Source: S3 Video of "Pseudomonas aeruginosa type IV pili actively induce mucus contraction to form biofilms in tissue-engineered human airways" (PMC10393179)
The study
The authors grow human bronchial epithelial cells into tissue-engineered airways that secrete mucus, add the bacterium Pseudomonas aeruginosa, and use live microscopy to study how bacteria and mucus interact during colonization.

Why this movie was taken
It is an ex situ experiment, with mucus removed from the tissue. Mucus was labelled with fluorescein-jacalin (a lectin that binds glycans; green), collected in D-PBS from 8.5-month-old bronchial cells grown on a Transwell membrane, and put in a small PDMS gasket on a glass-bottom dish. Exponential-phase P. aeruginosa expressing mScarlet (orange; apparently wild-type PAO1, no mutant is named) were then added. Green and orange overlap looks yellow. Single panel, spinning disk confocal time-lapse. The printed clock runs from 195 to 315 min, apparently counted from adding bacteria; 25 frames, so about 5 min apart. Scale bar 100 µm.

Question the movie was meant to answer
How are the bacteria and the extracted mucus arranged, and does the arrangement or shape of either change over the recording?

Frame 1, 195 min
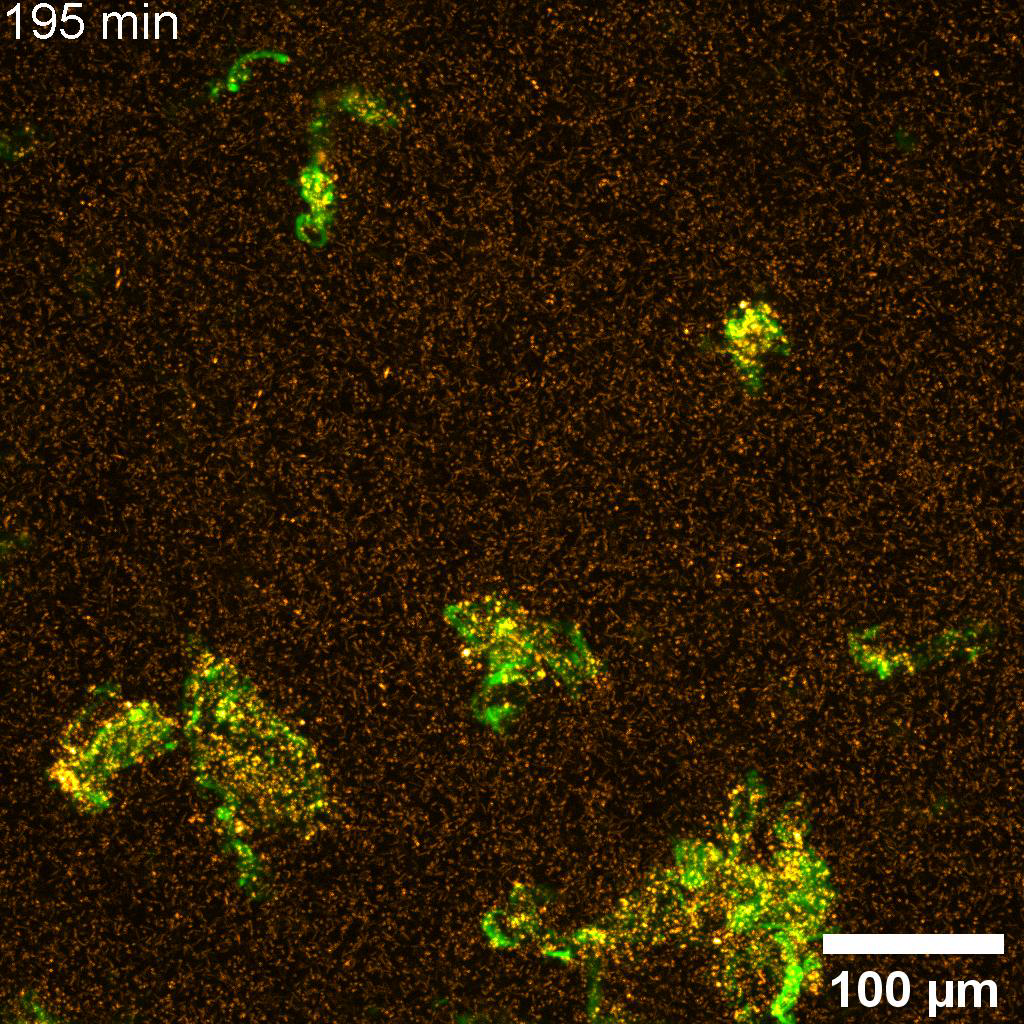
Airway mucus is a hydrogel of long, heavily glycosylated mucins, in the lung chiefly MUC5AC and MUC5B. Over a living epithelium it is constantly secreted and moved by cilia. Here it has been removed from the tissue, so neither secretion nor ciliary beating can reshape it. Any remodelling would have to come from the bacteria, from the gel relaxing or degrading, or from drift in the fluid. *P. aeruginosa* swims with a polar flagellum and, in other work, attaches to and pulls on surfaces with retractile type IV pili. It also secretes enzymes that can attack mucus. The experiment asks whether bacteria alone can rearrange the gel.

At 195 min the mucus is discontinuous: jacalin-bound glycans mark separate strands, folded sheets and clumps, from tens of micrometres to roughly 200 µm across. Single mScarlet rods crowd the fluid between them, so a large unattached or glass-associated population persists. Bacteria are also concentrated on the mucus as bright puncta, probably small groups or overlapping cells. Colonization is uneven: the compact clump and large sheets are densely studded, while one thin curved strand is nearly bare. The bacteria have therefore already associated with the mucus, but one frame cannot show whether they are deforming it. The open, irregular fragments are the baseline for judging that.

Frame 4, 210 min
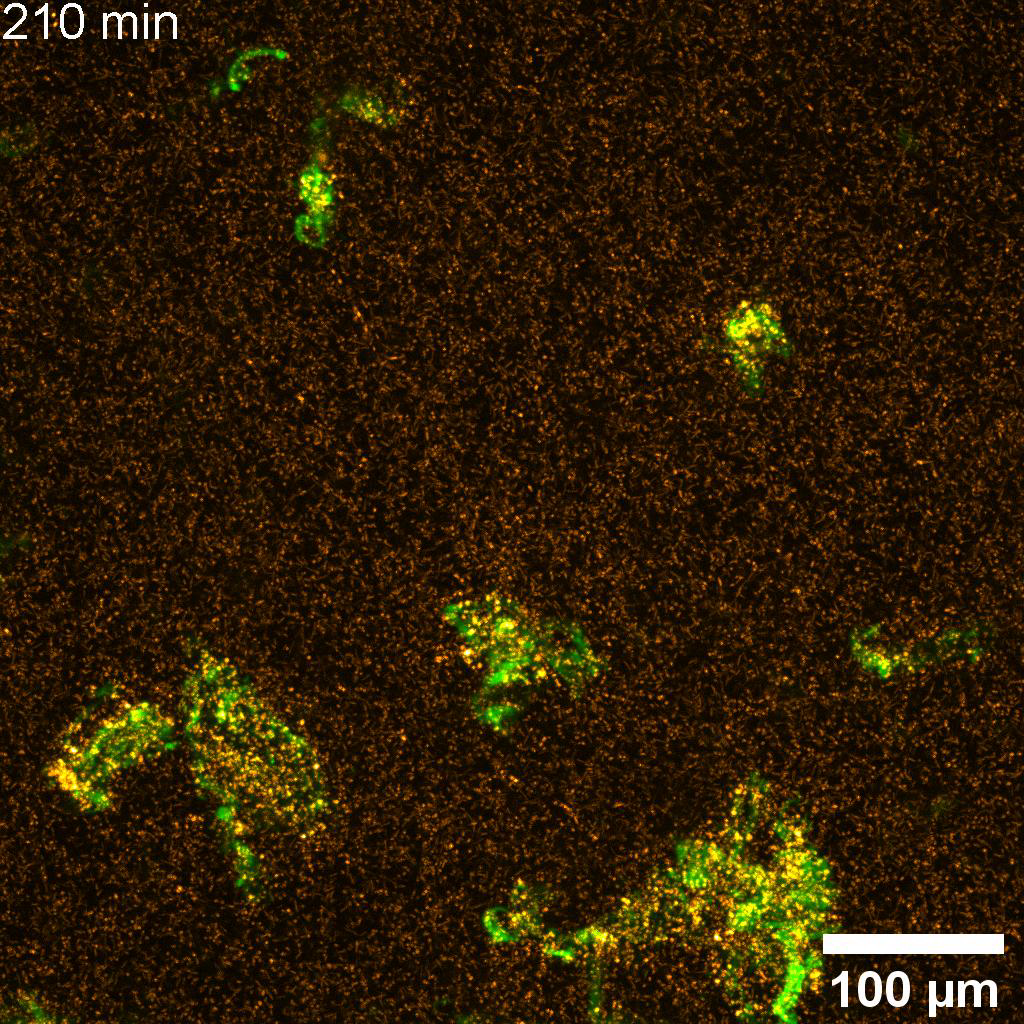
The mucus gel holds its shape over these 15 minutes. The strands, sheets and clumps keep their outlines and spacing to within the frame-to-frame variation, so neither fluid drift nor rapid dissolution is moving or removing them. If bacteria are pulling on the gel, any net deformation is still too small to see here.

The bacteria appear to form two populations. In the open fluid, the fine pattern of single rods differs from one frame to the next, as expected if cells swim or are carried through the focal plane, although 5-minute sampling cannot track individuals. On the compact clump, several bright mScarlet puncta stay in nearly the same places, so these cells or small groups are probably held by the mucus, by adhesion or by entrapment in its mesh. The thin curved strand remains almost bare despite the crowded fluid around it, so contact alone may not ensure retention; local gel structure or glycan composition may matter.

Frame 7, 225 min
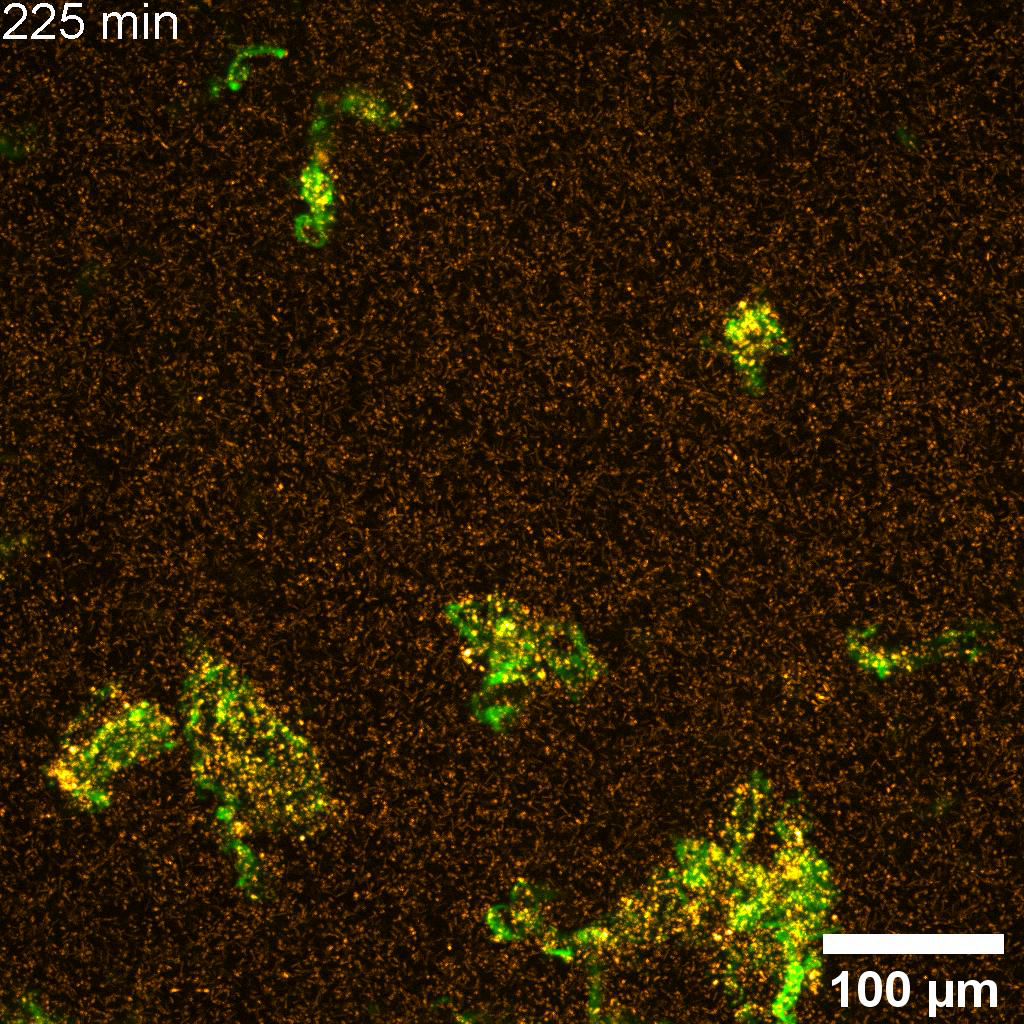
The mucus remains mechanically stable under its bacterial load. The folded sheets, the compact clump and the thin strands keep their size and spacing through 225 min, and small differences in strand thickness or brightness are no larger than slight focus changes would give. Densely colonized fragments deform no more than the sparsely colonized strand, so there is no sign yet that bound bacteria are contracting or dissolving the gel. Any pilus forces may be too weak, too uncoordinated or opposed by a gel that is already stiff or anchored to the glass. Contraction before 195 min would also have been missed.

Bright mScarlet puncta keep recognizable positions on the compact clump and the central folded fragment, which strengthens the case for stable retention. They do not clearly enlarge or merge. The surrounding rods still change pattern between frames without visibly thinning out, so there is no obvious net transfer from fluid to mucus.

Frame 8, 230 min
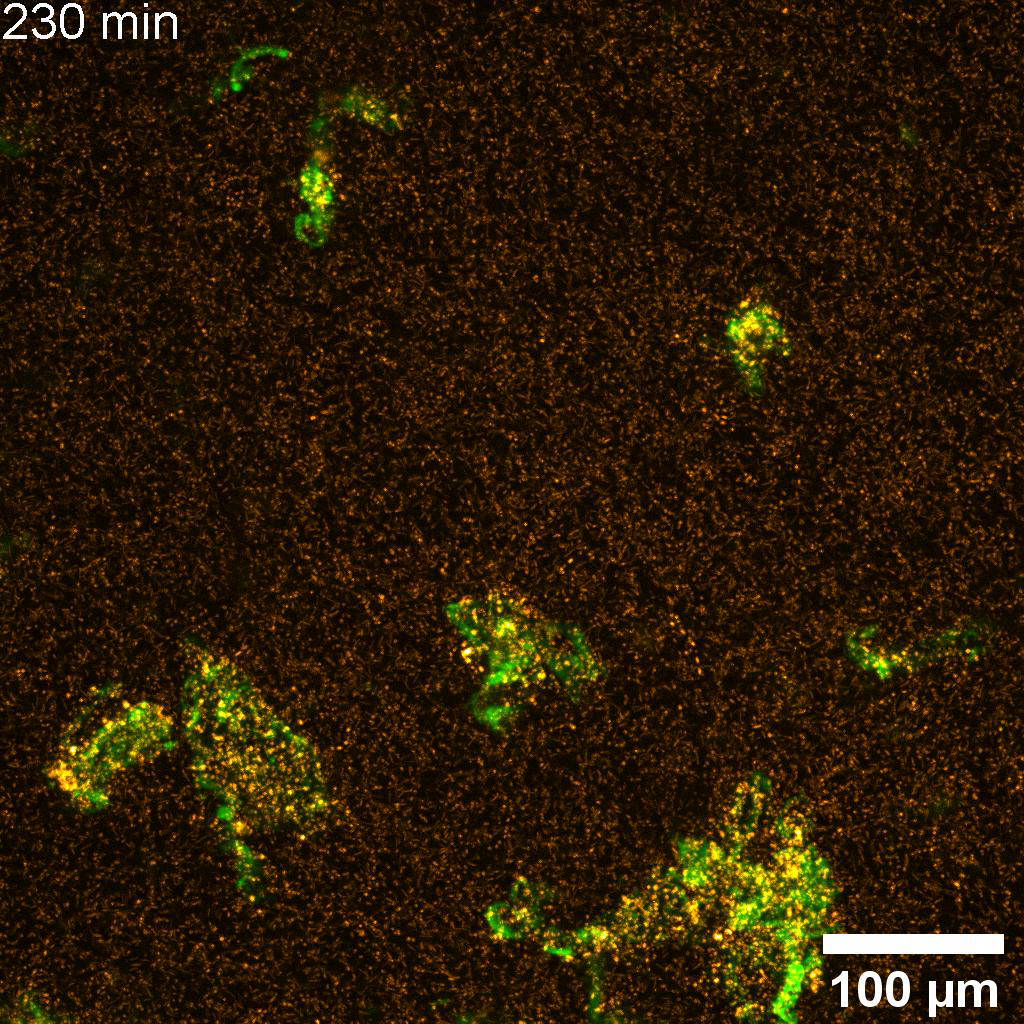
The mucus gel still resists its bacterial load. The folded sheets, the large mass and the right-hand curved strand keep their outlines and spacing, and the compact clump's slightly more open centre is within what a small focus shift would give. There is still no measurable contraction or dissolution.

The change is in the fluid population. A small knot of bright rods below the right-hand strand at 225 min is gone, and a short, roughly linear row of bright rods now lies between that strand and the central fragment. Neither group shows clear jacalin signal. They are probably small aggregates drifting or swimming through the focal plane, although the row could instead be cells on a mucus thread too thin or glycan-poor to see. Five-minute sampling cannot show whether they are the same cells. In contrast, the puncta on the mucus largely persist, which again points to retention by the gel.

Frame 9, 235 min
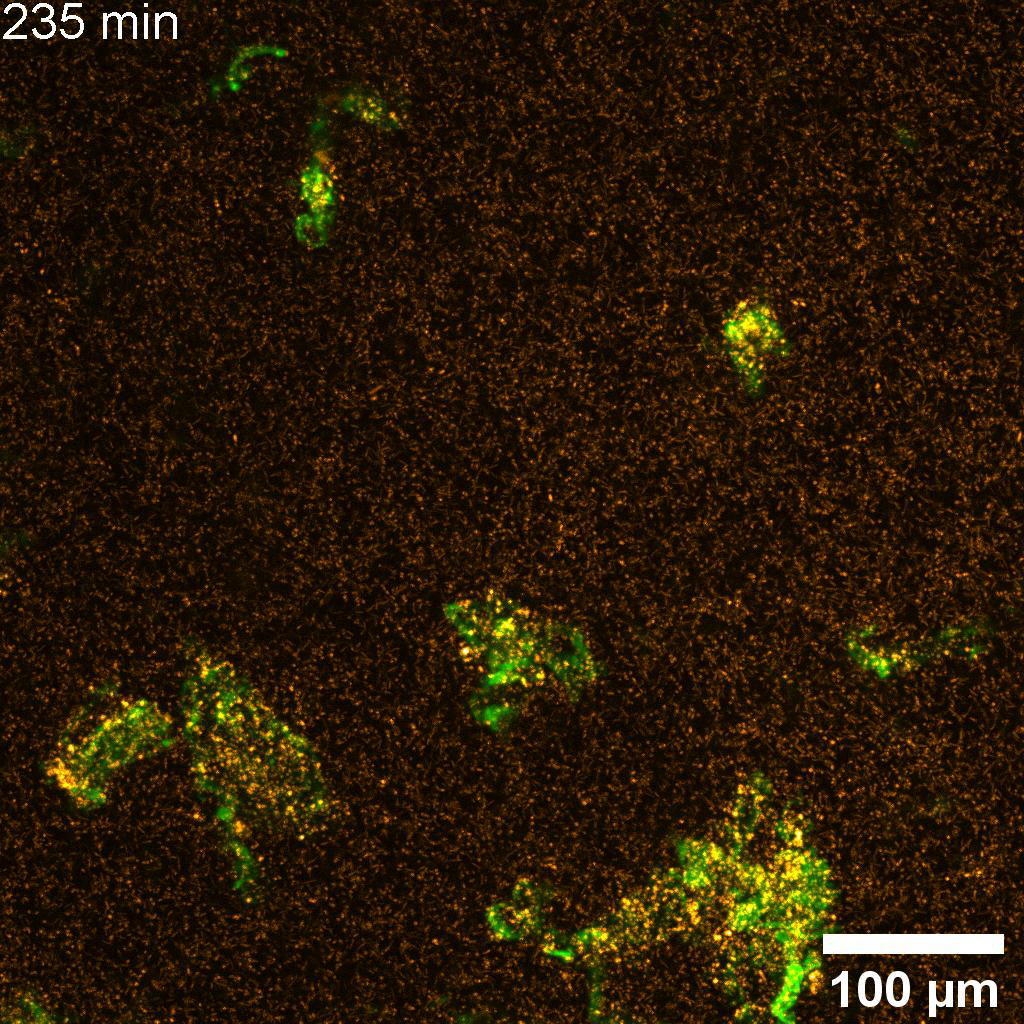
The mucus again keeps its overall form, so the bacteria still produce no measurable net contraction. The folded sheets, the large mass and the nearly bare strand keep their 230 min outlines.

The broad sheet temporarily shows about a third fewer bright mScarlet puncta, and its jacalin signal falls by roughly a fifth in the same frame; the free rods dim slightly too. Loss of cells, mucin and free bacteria together in five minutes is unlikely, so the focal layer has probably shifted.

The small compact clump goes the other way. Its open centre looks more filled and mScarlet puncta are more evident down its tail, yet its outer width is unchanged. The same focal shift may bring a different, bacteria-rich layer of the clump into view, although cells may also be moving within soft gel. This is not evidence of compaction or recruitment.

The row of bright rods between the central fragment and the right-hand strand has gone. That favours a transient, unattached group over cells fixed to an unseen mucus thread, although a drifting thread remains possible. Bright groups remain on the mucus while the fluid pattern changes, as expected if the gel retains cells.

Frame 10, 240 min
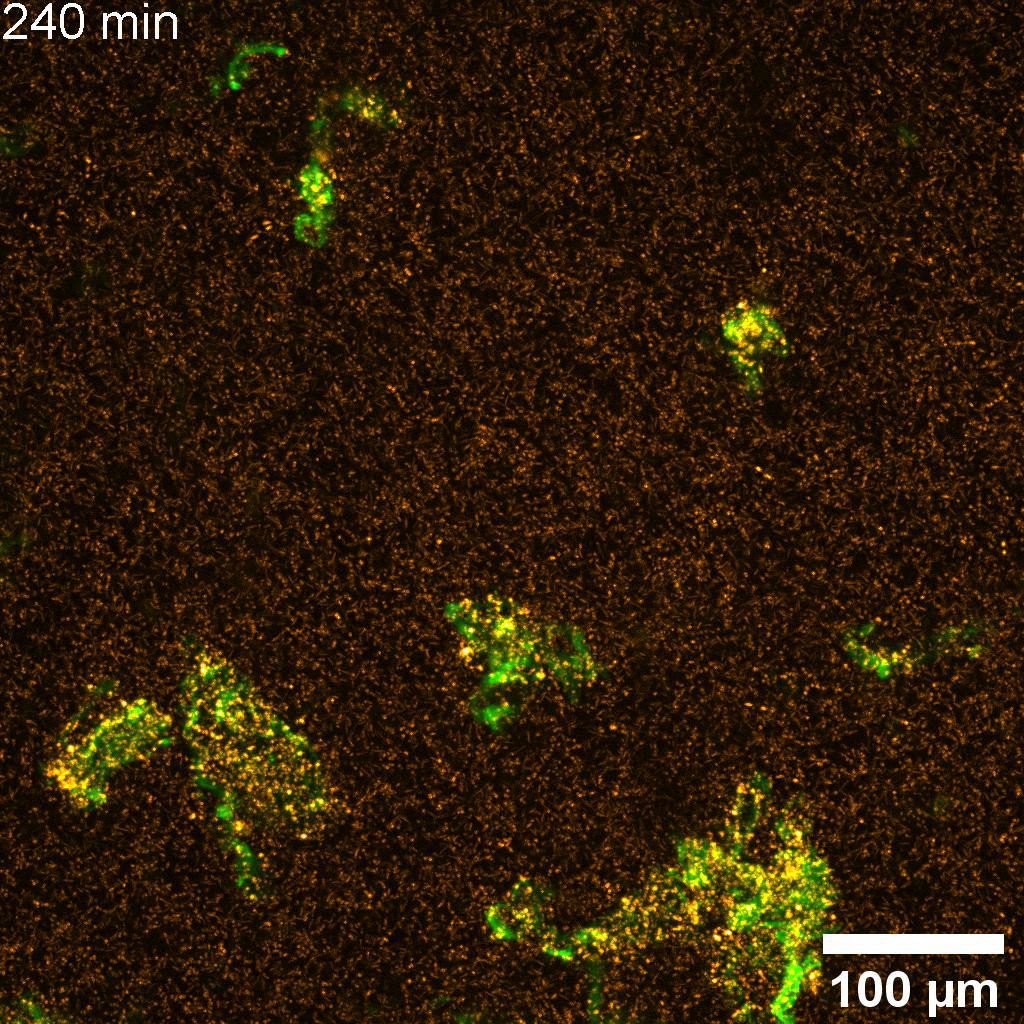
The mucus gel keeps its shape for another five minutes, so its bacterial load still causes no measurable net contraction or breakdown. The paired sheets, the central fragment and the large mass hold their outlines and spacing. The compact clump keeps its more filled centre, but its outer width and length have not shrunk. A change in focal layer or rearrangement within the clump therefore still fits better than compaction.

The broad sheet shows sharper mScarlet puncta and a clearer jacalin-labelled rim. Free rods beside it also look crisper, so a slight focus shift probably explains this better than a burst of new attachment. The bright bacterial group on the left edge of the central fragment stays in place while the surrounding rod pattern changes, again pointing to retention by the mucus. The fluid around the fragments remains crowded, with no visible depletion zone that would suggest rapid recruitment.

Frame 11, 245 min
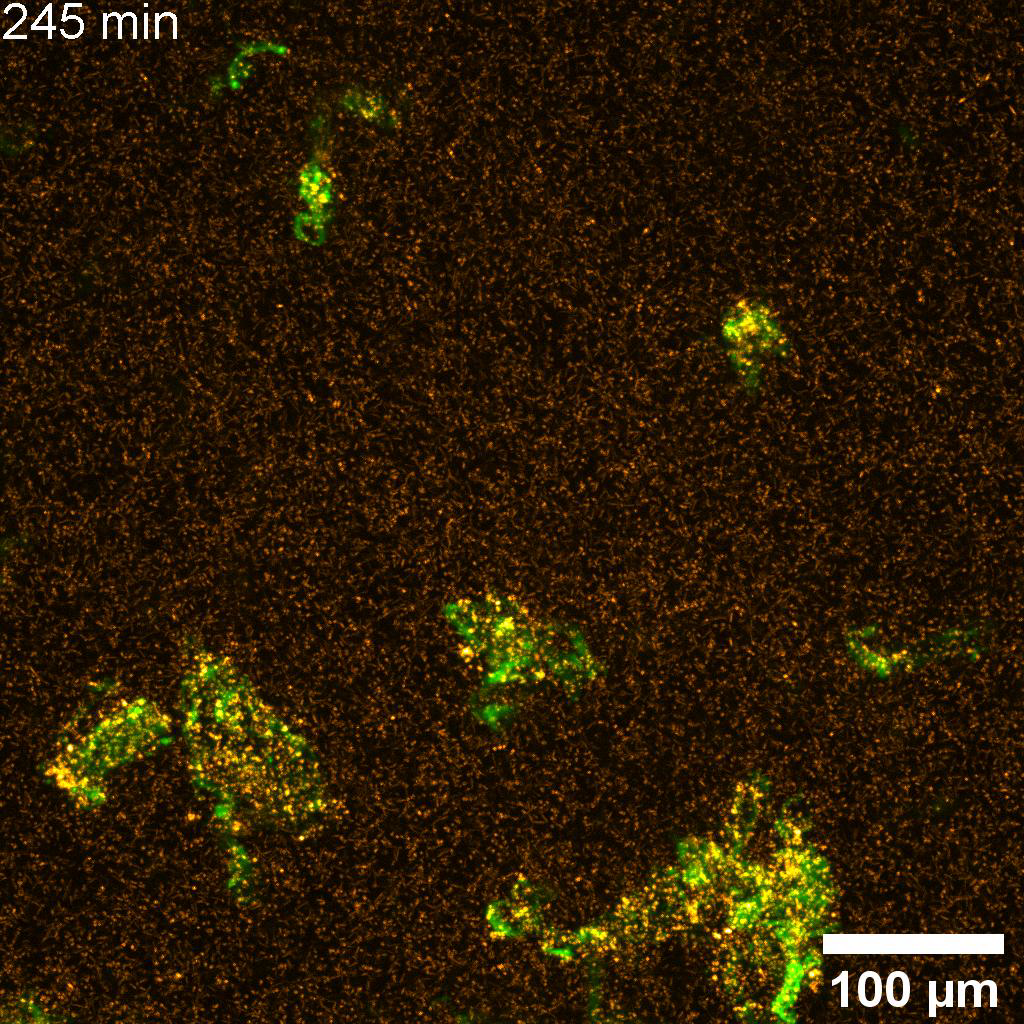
The mucus keeps its overall shape, with no sustained contraction or dissolution by 245 min, but its most loosely held part bends. The free end of the narrow tail below the broad sheet swings about 5 µm to one side of its 240 min position, its middle about 3 µm and its base only about 1 µm. A shift that grows with distance from the base is bending of the tail, not drift of the sheet. Fluid motion, gel relaxation or bacterial pulling could each bend such a thin strand, and one frame cannot separate them.

In the compact clump, the mScarlet puncta that had become prominent down the tail are fewer and dimmer, while the clump's width stays the same. That reversal argues against lasting recruitment or compaction there. Because the far end of the right-hand strand also dims, a small change in focal layer probably contributes, although some cells may have moved or detached.

The bright bacterial group on the central fragment's left edge persists, whereas a bright pair in the open fluid has gone, again separating cells held by mucus from the changing fluid population.

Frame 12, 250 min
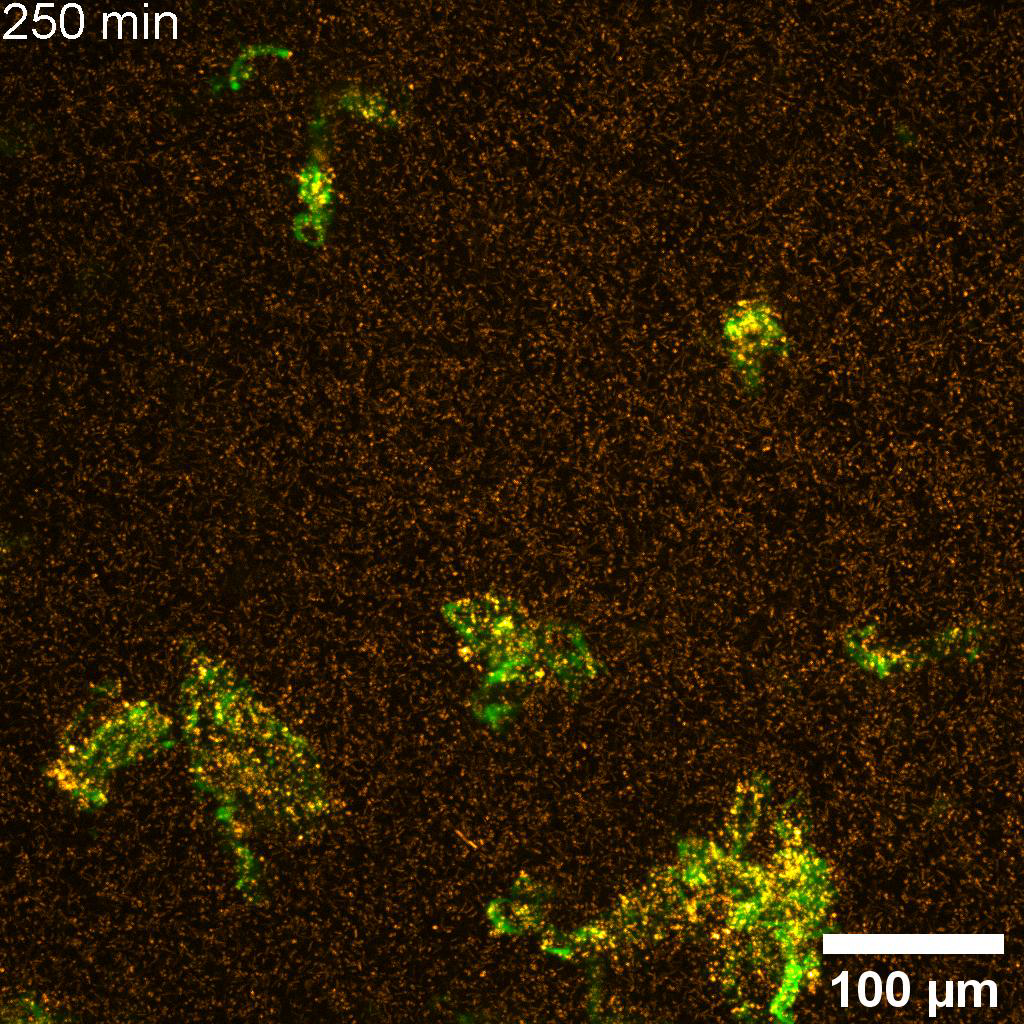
The bent mucus tail springs back: by 250 min its free end lies within about 1 µm of where it was at 240 min, reversing the 5 µm swing. It does not shorten. A reversible bend fits passive flexing in the fluid better than bacteria hauling the tail steadily inward, although a brief pull and release would look the same.

The thin side arm of the large mass behaves differently. Its tip has swung about 6 µm toward the central fragment since 195 min, roughly half of that since 240 min, while its junction with the mass has moved only about 1 µm. The arm is pivoting slowly on a held base; relaxation, fluid drag or weak pulling could drive it. The bodies of the fragments, including the compact clump, keep their size, so there is still no net contraction. The broad sheet dims in both jacalin and mScarlet in this frame, probably because the focal layer has shifted again.

In the fluid, a straight mScarlet-bright streak more than 10 µm long appears without detectable jacalin. It is probably an elongated cell, a short chain, or a cell smeared by motion. The bacterial group on the central fragment's left edge persists, consistent with continued retention by the mucus.

